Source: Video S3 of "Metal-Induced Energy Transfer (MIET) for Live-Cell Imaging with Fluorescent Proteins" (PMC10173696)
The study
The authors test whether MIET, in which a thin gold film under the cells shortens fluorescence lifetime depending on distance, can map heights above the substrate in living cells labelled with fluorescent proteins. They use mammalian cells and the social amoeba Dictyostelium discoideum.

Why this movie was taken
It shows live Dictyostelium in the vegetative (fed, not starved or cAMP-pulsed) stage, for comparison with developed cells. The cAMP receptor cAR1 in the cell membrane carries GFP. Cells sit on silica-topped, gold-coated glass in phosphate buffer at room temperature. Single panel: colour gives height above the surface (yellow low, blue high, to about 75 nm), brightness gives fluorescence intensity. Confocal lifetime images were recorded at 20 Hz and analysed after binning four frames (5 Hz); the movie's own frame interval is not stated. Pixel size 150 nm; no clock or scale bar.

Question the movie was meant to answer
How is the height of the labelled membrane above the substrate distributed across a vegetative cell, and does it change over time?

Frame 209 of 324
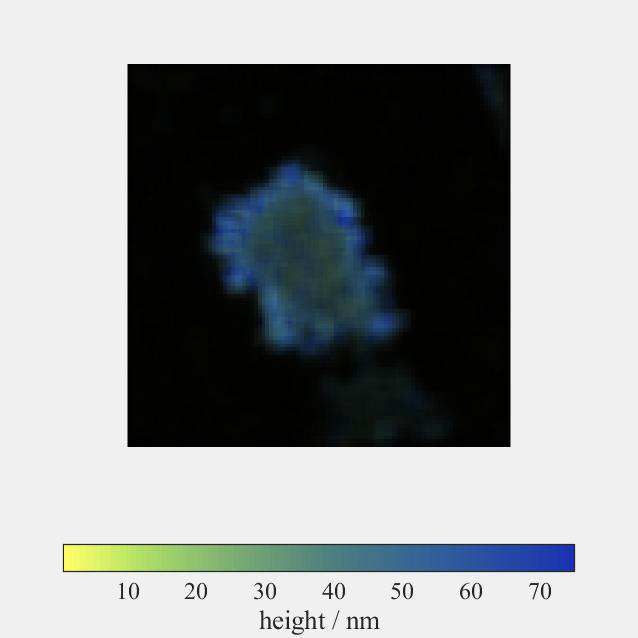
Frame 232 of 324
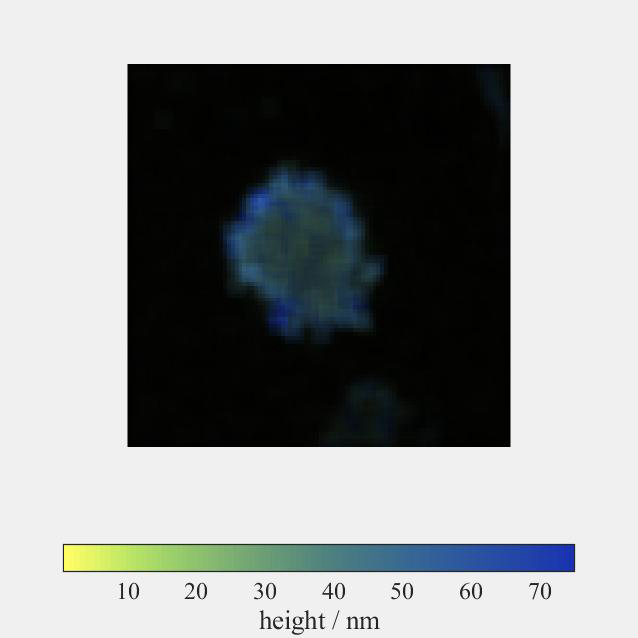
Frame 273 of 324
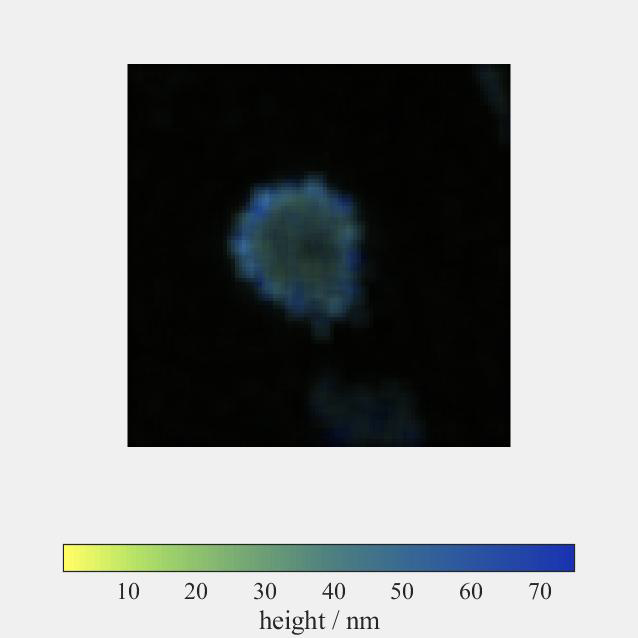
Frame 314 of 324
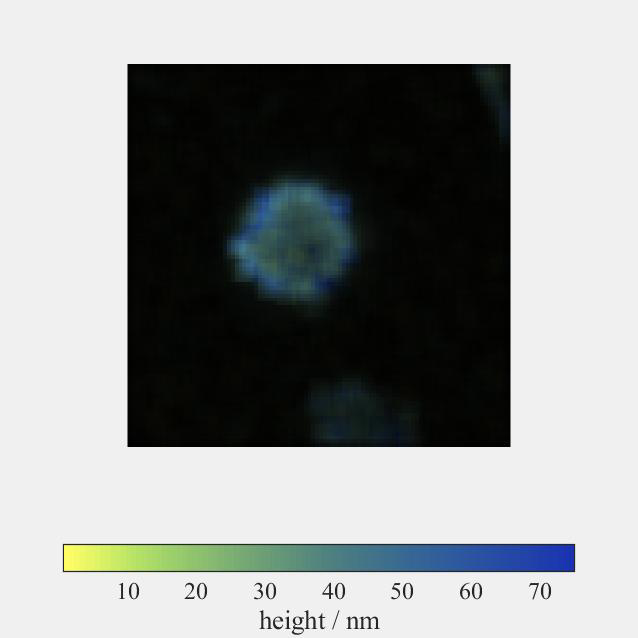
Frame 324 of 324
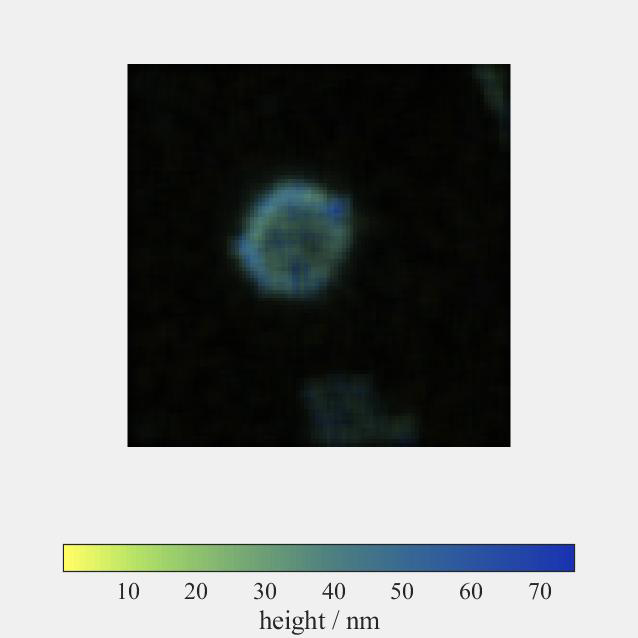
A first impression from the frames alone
A dim patch in the ventral membrane opens within a few frames and refills slowly without reading higher. Seen: the shallow dim patch of frames 268-277 is much larger and darker at 287, smaller at 296, and only a small spot at 314-324. The notes put opening at about 3 frames and filling at about 20. It mostly read level with or below its surroundings, with high readings only at isolated places beside it at 287. Known: near gold, modest lifting reduces quenching, so it should brighten the label and lengthen its lifetime. Inference: a few tens of nanometres of lifting fits poorly. Insertion of cAR1-poor membrane that receptor then re-enters fits the fast-open, slow-fill asymmetry; contractile-vacuole discharge is one candidate. If so, lifetime imaging could separate receptor-poor membrane from detached membrane, and the fill could report receptor entry. A tall vault that carries membrane out of the focal volume, leaving short-lived background, remains a serious alternative.

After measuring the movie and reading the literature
A dim patch snaps open beneath an amoeba
Once, under one living amoeba, a micrometre-sized patch of the labelled lower membrane lost about half its brightness within two or three movie frames and regained it over about fifteen, while its mapped height rose only about 4 nm.

What cannot be tested comes first. The recording has no vacuole marker, no transmitted light and no photon decays, so the cause, and whether the membrane was receptor-poor or lifted, stay open. Everything below rests on one large event in one cell.

Beneath the brighter vegetative amoeba, a region of the substrate-facing membrane dims slowly, snaps open and heals. Centre brightness relative to a surrounding ring drifts from about 0.82 at frame 240 to 0.63 at frame 279, then falls to 0.50 and 0.36 in two frames, and regains 0.66 near frame 297. The patch peaks at 154 pixels in frame 282, earlier than the first reader thought. A control site shows no such dip. A brightness step at the same frame dims the neighbouring cell too, but the within-cell ratio removes it.

The height is the interesting part. The patch averaged 40.0 nm before, 43.9 nm while open and 40.4 nm later; the ring read 44-47 nm and the control fell slightly. So it stayed below its surroundings on average, although it exceeded the ring in 3 of 10 open frames and rose 2-4 nm on its own baseline. That rise counts against pure receptor loss. Yet almost no pixel passed 60 nm, whereas the calibration keeps climbing well beyond that. In the paper's Figure 1, dim areas have short lifetimes; here brightness fell as lifetime rose slightly. Loss of near-surface label fits, but distant membrane mixed with short-lived background could imitate it.

Refilling by receptor diffusion does worse. Early recovery is nearly uniform, and a uniform rise beats diffusion in 12 of 12 frames. Against this, the edges lead after frame 285, and the fit misjudges synthetic diffusion rates about twofold. At an assumed 5 Hz, published cAR1 diffusion is roughly 24 times too slow.

My preferred account, about 40%, is a vacuole discharging at the ventral face: the slow-then-sudden course resembles contractile vacuole cycles (PMC7262877). Lifting without a vacuole is close behind.

Smaller dim spots occur at frames 130-134 and 182-188 but are not shown to be related. A search of the developed-cell movie at every second frame gave no clear equivalent; the candidates inspected were edge changes, and its mottled contact could hide small events.

The paper reports heights, boundaries and fluctuations, and neither Figure 2 nor S8 shows this event. Vacuole discharge is well known; what is left as new is a single lifetime view of a ventral label loss. Pooled decays from the raw photon file, or a vacuole marker in several cells, would decide it.

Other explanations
1. Lifting without vacuole discharge (vault, cup, actin-driven detachment), about 30%. For: the 2-4 nm rise while the control fell; rapid, nearly uniform early recovery. Against: the calibration keeps rising, about 2.1 ns at 41 nm, 2.7 at 75 and 3.15 at 150 (read by eye), so descending membrane should give blue pixels, and almost none appear. It survives if residual light mixes long-lived distant membrane with short-lived gold, autofluorescence or scatter. Not testable without decays. No raised membrane ring seen.
2. Receptor-poor membrane refilled by lateral receptor diffusion (first reader), about 10%. For: small lifetime change; edges lead after frame 285. Against: speed and early uniformity.
3. Nucleus or organelle excluding out-of-focus light, about 5%. May explain slow dimming, not the sudden opening.
4. Display or focus artefact, about 5%. For: a global 20% step at the same frame. Against: neighbour and control site form no hole.
5. Something else, about 10%.

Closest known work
Nearest opened: PMC7262877 (passages), contractile vacuoles filling and expelling over tens of seconds, by DIC and dajumin-GFP. Same timescale if the frame rate is 5 Hz; it has no ventral receptor label and no height in the passages read. Left as new: one local loss of cAR1 label in the substrate-facing membrane with simultaneous lifetime. PMC9344532 (passages): review, vacuole discharges by kiss-and-run, citing Essid et al. 2012 (PMC3315810, could not be opened), which may already show ventral discharge. PMC3770602 (passages): cAR1 diffusion coefficient; dorsal and front marking, no ventral hole. PMC3547869 (abstract only): starved cells periodically change overall distance from gold; whole cell, not a patch. PMC5154761 (abstract only): macropinocytic cups and basal waves.

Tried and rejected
Diffusion refill as main route: first fit was bounded and unmasked, so repeated with a wider range, a mask and synthetic positive controls. Saturation and global brightness steps: checked with neighbour, background and control site. Repeats: local-loss search in S3 and S2, candidates inspected. Conservation of displaced label in the ring: not testable, because whole-frame brightness jumps at frame 281. My earlier wording that the height rise was within fit error was too strong: the single-frame error is 4-6 nm, but the ten-frame mean rose 2-4 nm while the control fell.

